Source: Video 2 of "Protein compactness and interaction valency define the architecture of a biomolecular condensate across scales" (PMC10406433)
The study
The authors combine molecular dynamics simulations, a theoretical model and light microscopy of purified protein to study condensates formed by the disordered N-terminal 80-residue fragment of the budding yeast protein Lge1 (Lge1 1-80). They compare the wild type with mutants in which all arginines are changed to lysine (R>K) or all tyrosines to alanine (Y>A).

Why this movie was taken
It is part of the basic description of the condensates in vitro; a companion movie shows the wild type. Here recombinant R>K protein, made in E. coli, is in solution at 10 µM; there are no cells. Single panel, greyscale transmitted light with no fluorescence colour; the paper's methods describe DIC imaging on glass-bottom slides, but the mode is not stated for this movie. Round objects at different focal heights can look dark-rimmed, bright or blurred. The printed clock runs from 00:00 to 01:30, probably min:s (about 2 s per distinct frame); many file frames are repeats. Scale bar 5 µm.

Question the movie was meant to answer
How do R>K condensates behave over time in solution, including when they come close to one another?

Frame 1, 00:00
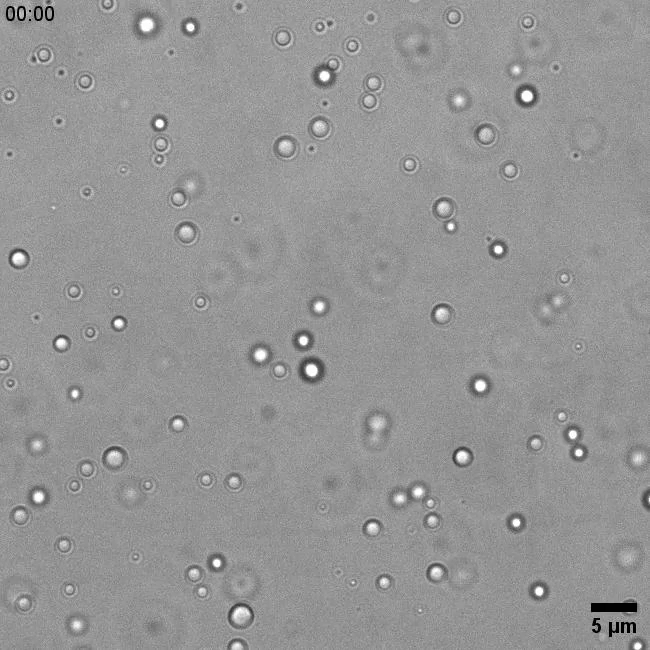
The R>K protein has already phase-separated: at 10 µM, the field holds many discrete protein-rich droplets, probably exchanging chains with a dilute protein solution around them. Each droplet is thought to be a network of disordered 80-residue chains held by many weak, short-lived contacts. In yeast, full-length Lge1 works with the ubiquitin ligase Bre1 in histone H2B ubiquitination, and its disordered region drives condensation [PMC7203014]; the N-terminal part studied here is rich in tyrosine and arginine. In the related disordered protein FUS, tyrosine–arginine contacts are major "stickers" [PMC5927716]. Lysine keeps arginine's positive charge but loses its flat guanidinium group, which stacks well on aromatic rings, so this mutant tests how far charge and the remaining tyrosines can sustain a condensate.

The droplets are round and range from below 1 µm to nearly 3 µm across, as expected if surface tension shapes a liquid, although a hardened droplet could stay round too. They lie at several depths, so bright centres and dark rims reflect focal height rather than different composition. Several neighbours sit close together or seem to overlap, but some may be at different heights. The movie can now test whether droplets that truly meet merge and relax into one sphere, as liquids do, or stick without fusing.

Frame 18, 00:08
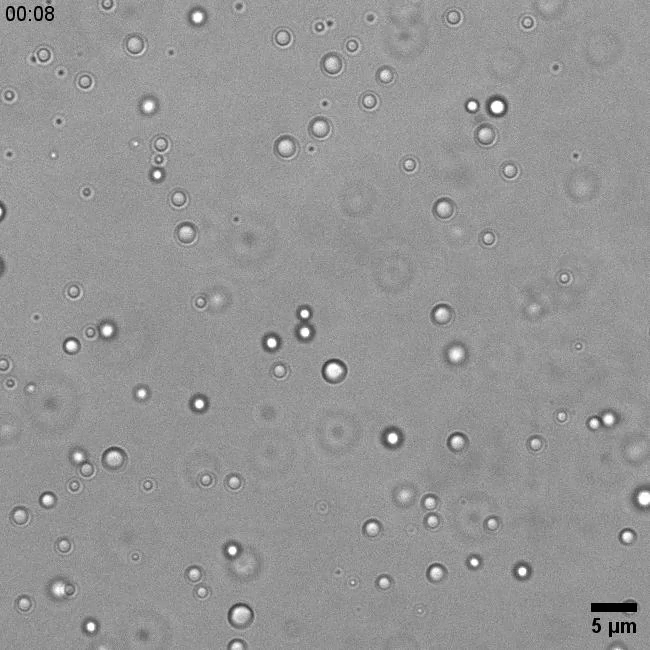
The R>K droplets behave as liquids: where mobile droplets reach settled ones, they coalesce. Two pairs show this best. A droplet in suspension drifts onto a small stationary one, and between 00:02 and 00:04 each pair becomes one larger round droplet at the stationary partner's position. Surface tension therefore reshapes them within one roughly 2 s interval, so the chain contacts must break and re-form quickly. The tyrosines and lysines left in this mutant still support a fluid condensate, though its viscosity cannot be compared with wild type here.

The field holds two populations: many droplets stay fixed, probably resting on the glass, while others wander by Brownian motion and some sink into focus. Closeness alone does not cause fusion. Several fixed neighbours remain separate, and one droplet of a close pair moved away, so those surfaces had probably never touched. Losses of other small droplets could be fusion or drift out of focus.

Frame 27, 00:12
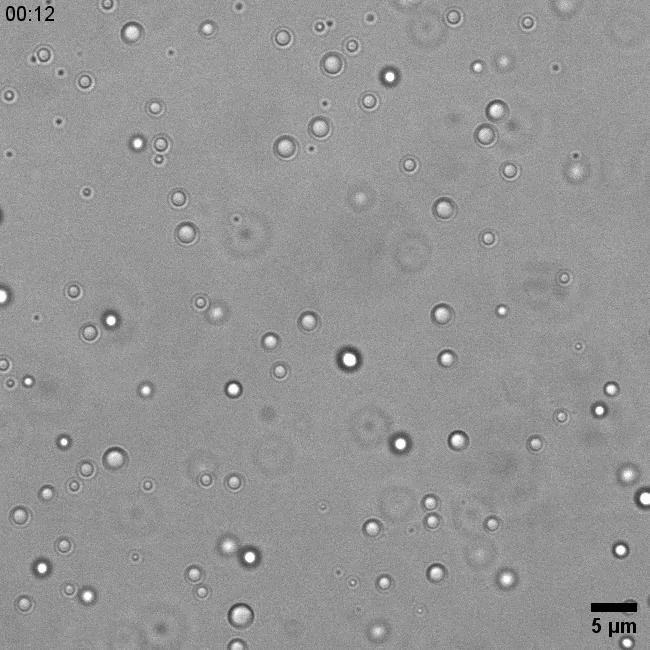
The R>K droplets keep coalescing, and freely suspended droplets can now be seen fusing with each other, so fusion does not require a partner resting on the glass. Near the middle, two mobile droplets lying almost in contact at 00:08 are a single, larger round droplet by 00:10, which then comes into focus, probably by settling. A third neighbour only about 4 µm away stays separate.

On the left, a suspended droplet drifts toward a small settled one, lies right beside it at 00:10, and by 00:12 one larger sphere occupies the settled droplet's place. Again, no dumbbell persists for 2 s, so interfacial tension outpaces viscous resistance at this scale.

Other encounters end without fusion. One mobile droplet overlaps a settled one at 00:10 and has moved clear by 00:12, probably having passed at another height. Repulsion between positively charged surfaces, or a thin film of solution yet to drain, could also delay contact, but these frames cannot distinguish them.

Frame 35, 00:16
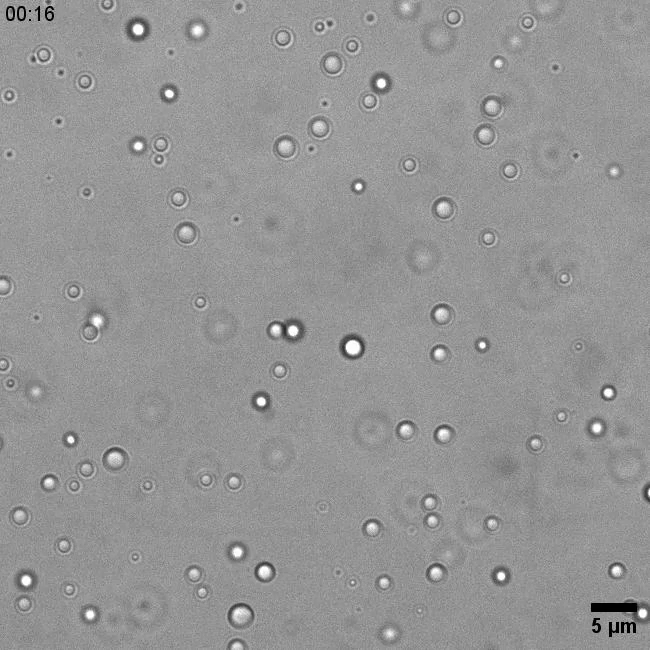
The R>K droplets show no clear new fusion over these 4 s, so encounters in three dimensions, rather than merging itself, probably limit how fast they coarsen. Near the middle, two mobile droplets drift together until their outlines nearly abut at 00:16, yet they remain two. Their focus differs, so one probably sits higher and their surfaces may not have met. To the upper right, a mobile droplet keeps jostling beside a fixed one without merging.

Other overlaps are passages at another height: a blurred droplet above a tiny settled one at 00:12 has moved off, leaving it unchanged. Just below the centre, two droplets close from about 6 to 4 µm as one comes into focus, setting up a possible encounter.

Three droplets near the upper left, sharp at 00:12, drift sideways and lose focus. Brownian motion can evidently lift small droplets again, so being in focus does not prove attachment to the glass.

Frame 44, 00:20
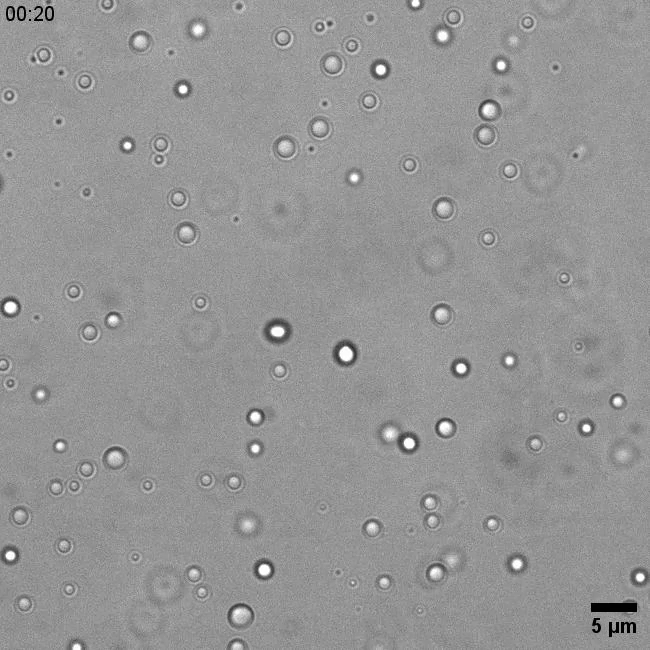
A mobile R>K pair near the middle now appears caught in the act of coalescing. The two droplets at 00:16 overlap by 00:18 but still differ in focus, and by 00:20 they look like one continuous oval body, longest roughly along their former axis. Once surfaces touch, chains probably mix across the join while surface tension pulls the joined body toward a sphere and the protein network's viscosity resists. An oval without a neck suggests much of that relaxation is done. One droplet above another could look similar, so rounding into a single sphere would settle it.

Other neighbours do not merge. The two approaching droplets below the centre come within about 3.3 µm at 00:18, then separate to about 4.3 µm as a third sinks toward focus beside one of them. The upper-right pair now nearly abuts but remains two. This fits random encounters, with no sign of lasting attraction at a distance.

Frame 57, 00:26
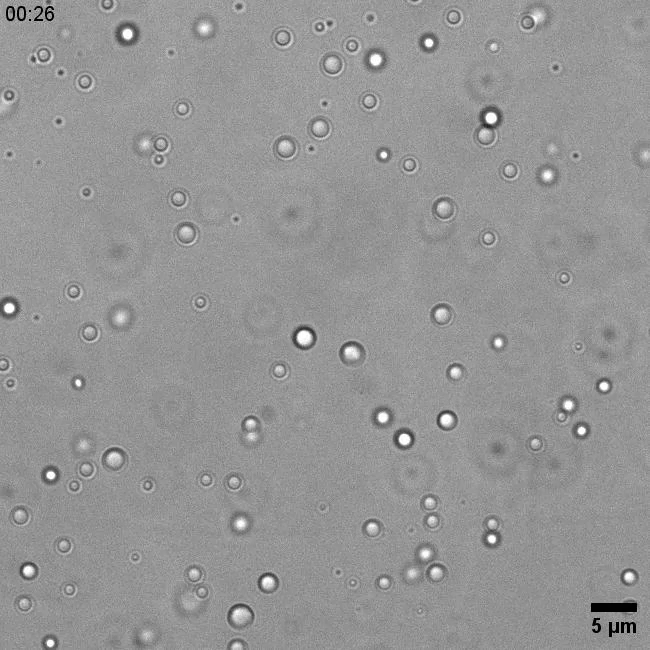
The R>K droplets complete the fusion half-seen at 00:20. The oval body is round by 00:22, then at 00:24 comes into focus as a single sphere about 2.5 µm across, confirming coalescence rather than one droplet passing above another. From overlap to sphere took at most about 4 s, so surface tension overcomes the viscous drag of breaking and re-forming chain contacts within seconds, and no elastic memory holds the oval shape.

No other fusion is clear. Left of centre, two droplets close from about 3.4 to 1.5 µm by 00:22, yet remain distinct through 00:26. The lower one's focus keeps changing, so it probably hovers at another height. A mobile droplet reaches a fixed one at lower right, and the upper-right pair now overlaps in outline; both remain double.

Droplets also exchange between depths: a sharp one at upper left loses focus and drifts off while another nearby settles in, again suggesting weak, reversible attachment to the glass.

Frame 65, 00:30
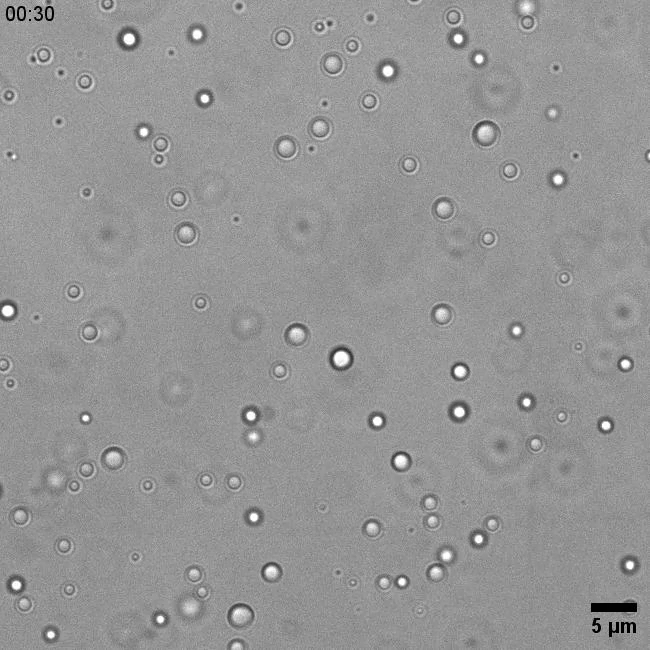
The R>K droplets resume coalescing, and one fusion is caught partway. Right of the upper centre, a small suspended droplet about 3 µm from a fixed one at 00:26 has joined it by 00:28 as a pear-shaped body with a small lobe. By 00:30 the lobe is gone and one slightly larger sphere remains at the fixed droplet's place. High curvature at the neck probably drives protein from the lobe into the larger body, with no rigid skin or lasting neck resisting it.

The long-jostling upper-right pair also overlaps further at 00:28, then becomes one nearly round droplet about 2.5 µm across, the size expected if two droplets near 2 µm pool their protein. Its delay of many seconds followed by quick rounding suggests that making contact, by matching height or draining the solution film between surfaces, was slow, not the merging itself.

The pair left of centre instead separates to about 2.3 µm, and a mobile droplet crosses a fixed one at lower right and moves clear, so both overlaps were probably at different heights.

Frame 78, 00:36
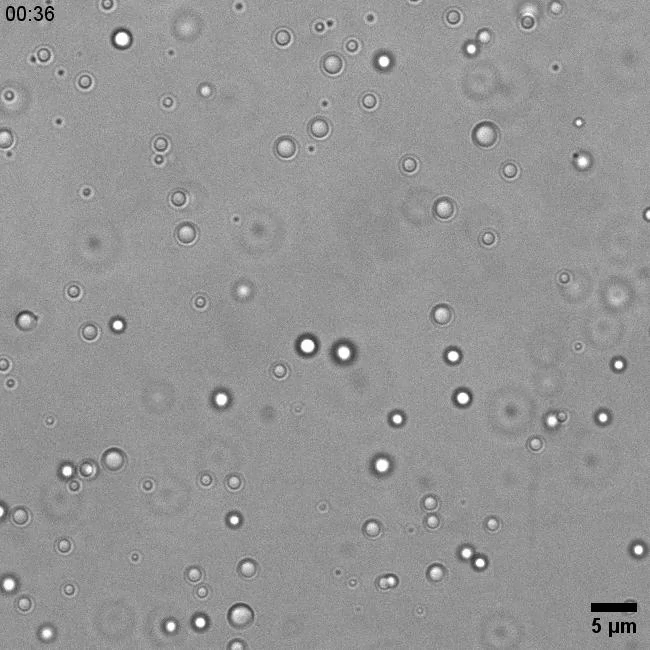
The R>K droplets most likely add one fusion, between the mobile pair left of centre that had separated by 00:30. Brownian motion brings them back almost into contact at 00:34, and at 00:36 one slightly larger round droplet remains, with no neighbour left beside it. Loss of the partner to another depth is less likely. Their many seconds of wandering against less than about 2 s of rounding again suggest that productive contact limits coarsening; two equal droplets that merge need gain only about 26% in diameter.

At the left, a larger mobile droplet reaches a tiny fixed one, which at 00:36 looks like a small bump on its rim. At lower right, a mobile droplet overlaps a settled one. Either could be early coalescence or overlap in height.

Other approaches fail: two droplets at lower left nearly meet at 00:34, then separate to about 3 µm. The large central pair closes from about 5.5 to 4 µm while both shift in focus, so neither seems anchored to the glass.

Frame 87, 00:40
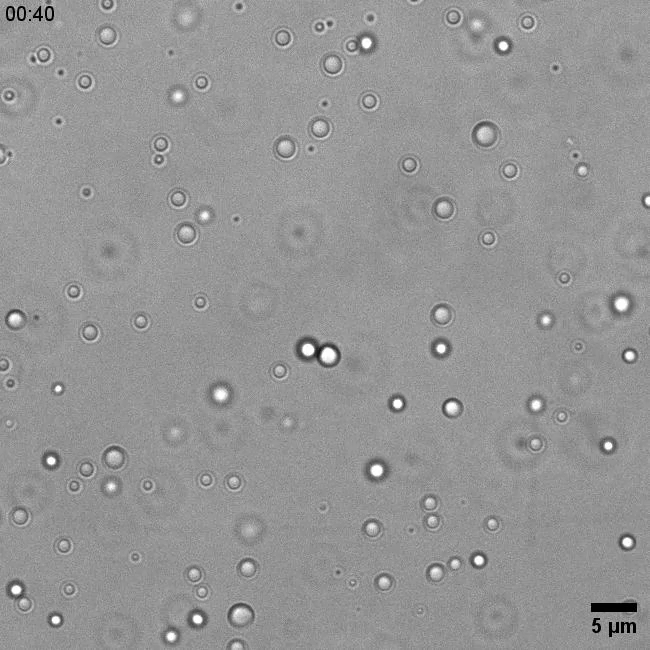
The R>K droplets resolve several earlier overlaps, and most were passages at different heights. The clearest coalescence is the lower-right pair: by 00:38 the mobile and settled droplets are one larger sphere in the settled droplet's place, and it stays that way at 00:40. Surface tension has again reshaped the merged protein liquid within about 2 s.

Other contacts were only apparent. The tiny droplet that looked like a bump on its larger neighbour at the left edge is still separate, and the larger one has moved away. Farther right, a mobile droplet lies squarely over a fixed one at 00:38, yet two separate droplets are there at 00:40, so a single overlapped frame cannot establish fusion.

The large central pair closes from about 4 to 2 µm, its outlines almost touching, but both remain distinct and differently focused. Another mobile pair nearly abuts at 00:38 and then parts, consistent with Brownian encounters rather than lasting adhesion.

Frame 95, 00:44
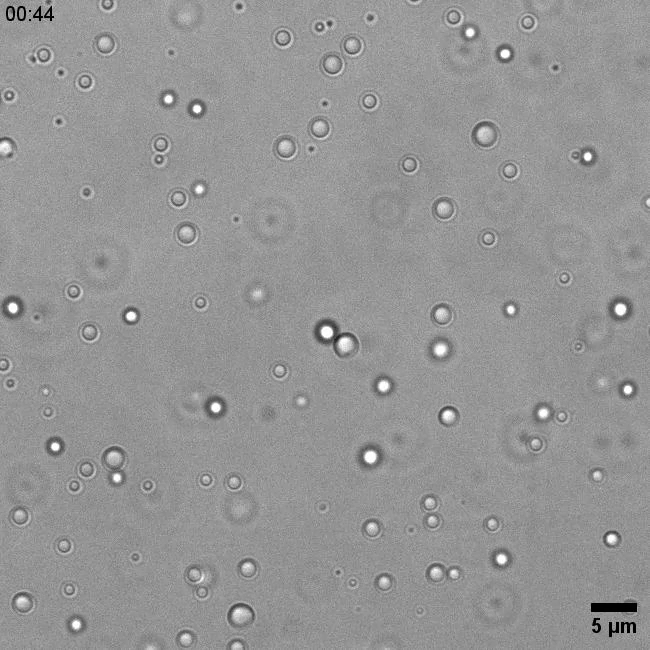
The R>K droplets complete two more fusions, both of a mobile droplet with a small settled one. Near the top, the pair overlaps at 00:42 and is one larger sphere in the settled droplet's place by 00:44. At lower left, two droplets side by side at 00:42 have likewise become one. Neither leaves a neck or a small remnant, so the merged protein still rounds within about 2 s.

The large central pair stays double. Its droplets remain about 2–2.4 µm apart, differently focused, while both shift roughly 2 µm the same way, unlike other suspended droplets. This may reflect chance, coupling through the fluid between them, or loose contact with an undrained film.

A droplet at left that was in sharp focus at 00:40 wanders off and leaves focus by 00:44, so it was probably only hovering near the glass, while one near the bottom comes into focus. To the right, a mobile droplet crosses a tiny fixed one without absorbing it.

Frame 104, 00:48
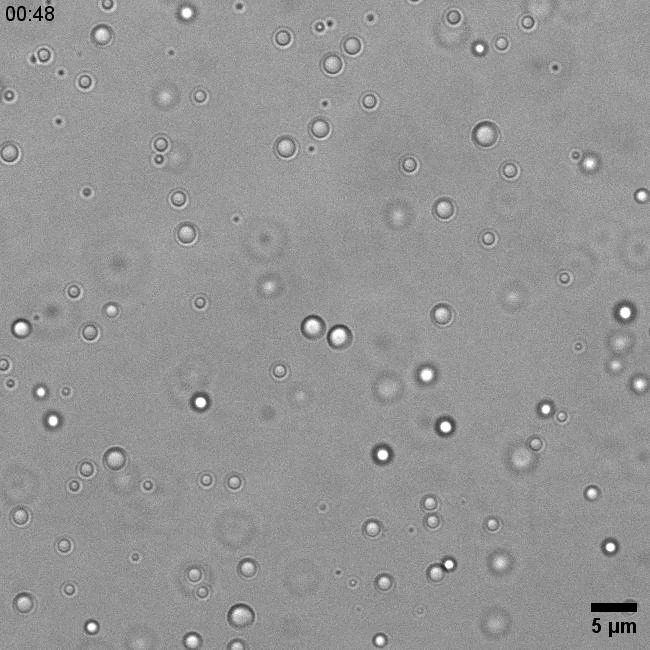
The R>K droplets add one fusion, at the left edge, while the large central pair shows that close approach at nearly the same height need not lead to coalescence. At the edge, a mobile droplet lies over a tiny settled one at 00:44; by 00:46 a single round droplet sits in the tiny one's place and stays there, so the speck has probably been absorbed.

The central pair's two droplets come into similar focus at 00:46 with outlines nearly touching, yet by 00:48 they have parted from about 2.7 to 3.1 µm between centres. This argues against firm adhesion. A thin undrained film, charge repulsion or a small remaining height difference could have kept the surfaces apart. The pair still shifts about 1 µm in the same direction, which fits coupling through the fluid between them.

Other mobile droplets pass beside settled ones without merging. Farther down the left side, one again touches the outline of a tiny fixed droplet at 00:46, then moves off and leaves it intact. At lower right, a mobile droplet stays against a settled one but changes focus, so it is probably at another height.

A large settled droplet near the bottom, nearly round at 00:00, is now about 15% longer than wide although nothing has visibly fused with it. It is probably spreading unevenly on the glass, which would let a fluid droplet depart from a sphere.

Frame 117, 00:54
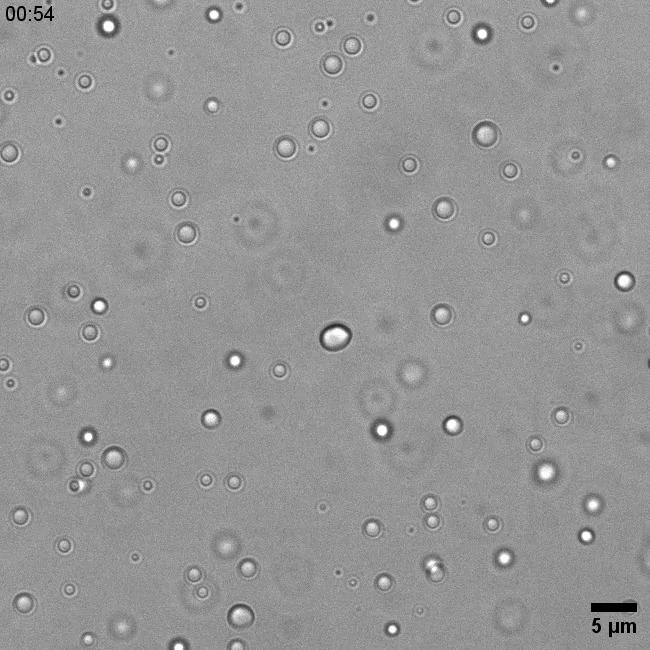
The large central R>K pair finally coalesces, and its rounding is caught partway. After many seconds of side-by-side drifting, the droplets are still about 3 µm apart at 00:50, overlap at different focus at 00:52, and by 00:54 share one continuous, neckless oval about 3.3 by 2.6 µm. That size roughly fits two droplets of about 2.4 µm pooling their protein. Surface tension is probably still pulling the oval toward a sphere; larger droplets should relax more slowly because the relaxation time scales with radius. The earlier parting was therefore delayed contact, not inability to fuse.

Three smaller fusions also occur. At right and at the left side, a mobile droplet overlaps a tiny settled one at 00:52, and by 00:54 one larger sphere sits in its place. The left one had touched the same speck before and moved away, so repeated encounters can end in fusion. Near the upper right, two droplets overlap at 00:50 and probably become one by 00:52, which then drifts away and loses focus, suggesting weak attachment to the glass.

Overlaps at lower right and lower left remain unresolved.

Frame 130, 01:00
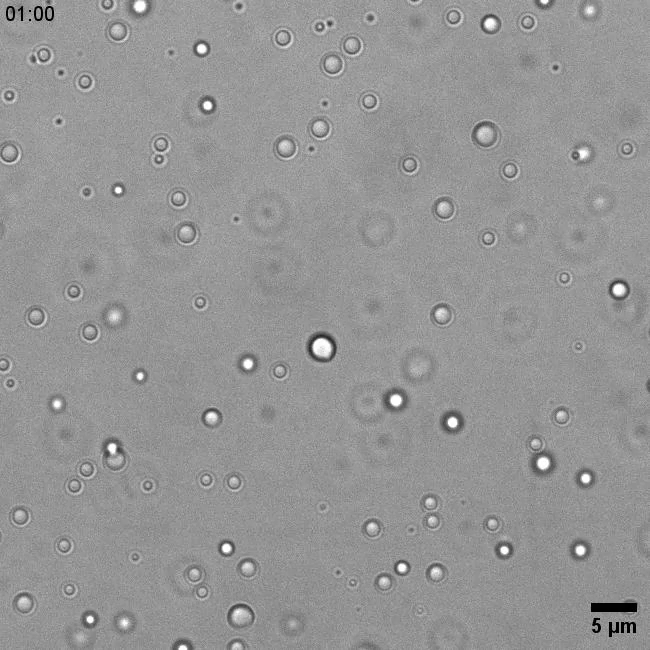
The large central R>K droplet finishes most of its rounding, confirming the coalescence caught partway at 00:54. Its length is about 1.26 times its width at 00:54, 1.12 times at 00:56 and only 1.07 times by 00:58, when it is a nearly round body about 2.9 µm across, close to the size expected if protein volume is conserved. This last part of the relaxation took about 4 s, compared with 2 s or less for many smaller pairs, in line with a relaxation time that grows with radius. Chain contacts therefore kept rearranging until surface tension had almost erased the oval, and the droplet remains free to drift.

The two unresolved overlaps now differ. At lower right the mobile droplet moves clear, leaving its settled neighbour. At lower left the mobile droplet vanishes by 00:58 and the small settled droplet looks larger, so they probably fused.

Droplets also settle at the upper left and right, while one right of centre comes into focus and leaves it again. A small droplet overlapping a large settled one at lower left remains unresolved.

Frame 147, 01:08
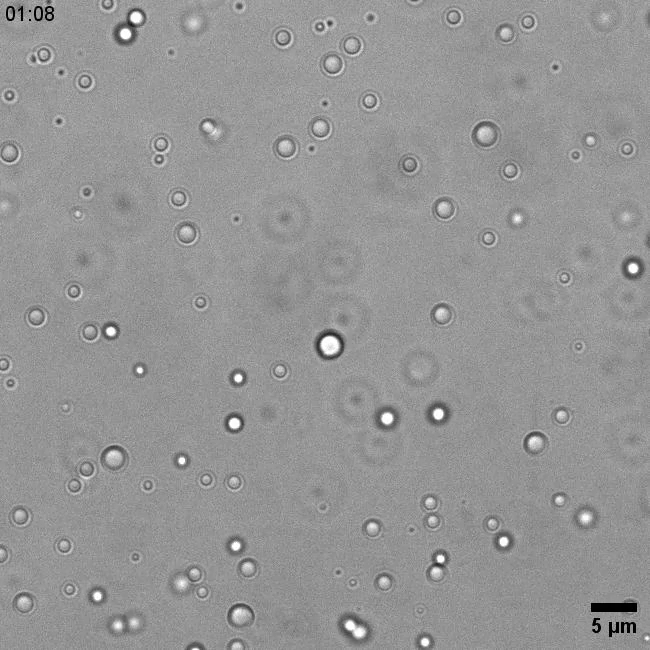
The R>K droplets add two fusions, each of a mobile droplet with a settled one. At lower left the overlap left open at 01:00 was a real encounter: by 01:02 only one larger sphere remains, and it stays single. At lower right a mobile droplet closes from about 2.3 µm to overlap a smaller settled one at 01:02; by 01:04 they share one slightly oval body in its place, nearly round by 01:06. Surface tension thus still rounds the merged protein within a few seconds, with no sign of hardening after a minute.

Other contacts remain undecided. A bottom pair stays double, with centres about 1.5 µm apart at 01:06 and 1.2 µm or less at 01:08 and both droplets out of focus, so it could be touching without fusing or stacked in height. At upper right a mobile droplet parts intact from a tiny fixed one, which was therefore a passage.

A droplet at upper left, sharp at 01:00, loses focus and now nearly abuts another mobile one, while others settle, consistent with weak attachment to the glass.

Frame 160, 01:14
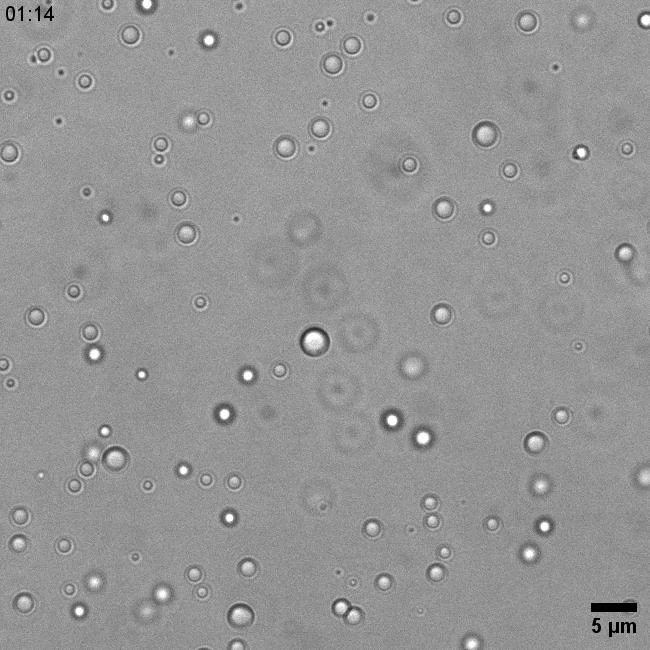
The R>K droplets add one clear fusion, while one close pair stays double. At upper right, a mobile droplet about 2.7 µm from a settled one touches it by 01:10, and by 01:12 one larger sphere occupies the settled droplet's place, so the protein is still fluid after more than a minute.

The bottom pair behaves differently. Its two droplets drift together as their axis turns from near-horizontal to vertical and back to oblique; by 01:14 both are close to focus, about 1.7 µm apart, with touching outlines. Moving as a doublet suggests weak adhesion or fluid coupling, with an undrained film or charge repulsion probably delaying fusion. Their closer spacing at 01:08 probably reflected a tilted axis.

Other neighbours part intact: the upper-left pair separates, and the small droplet above a settled one at lower right moves off and settles. The large central droplet stays round and comes toward focus. A mobile droplet overlapping a tiny fixed one at right is unresolved.

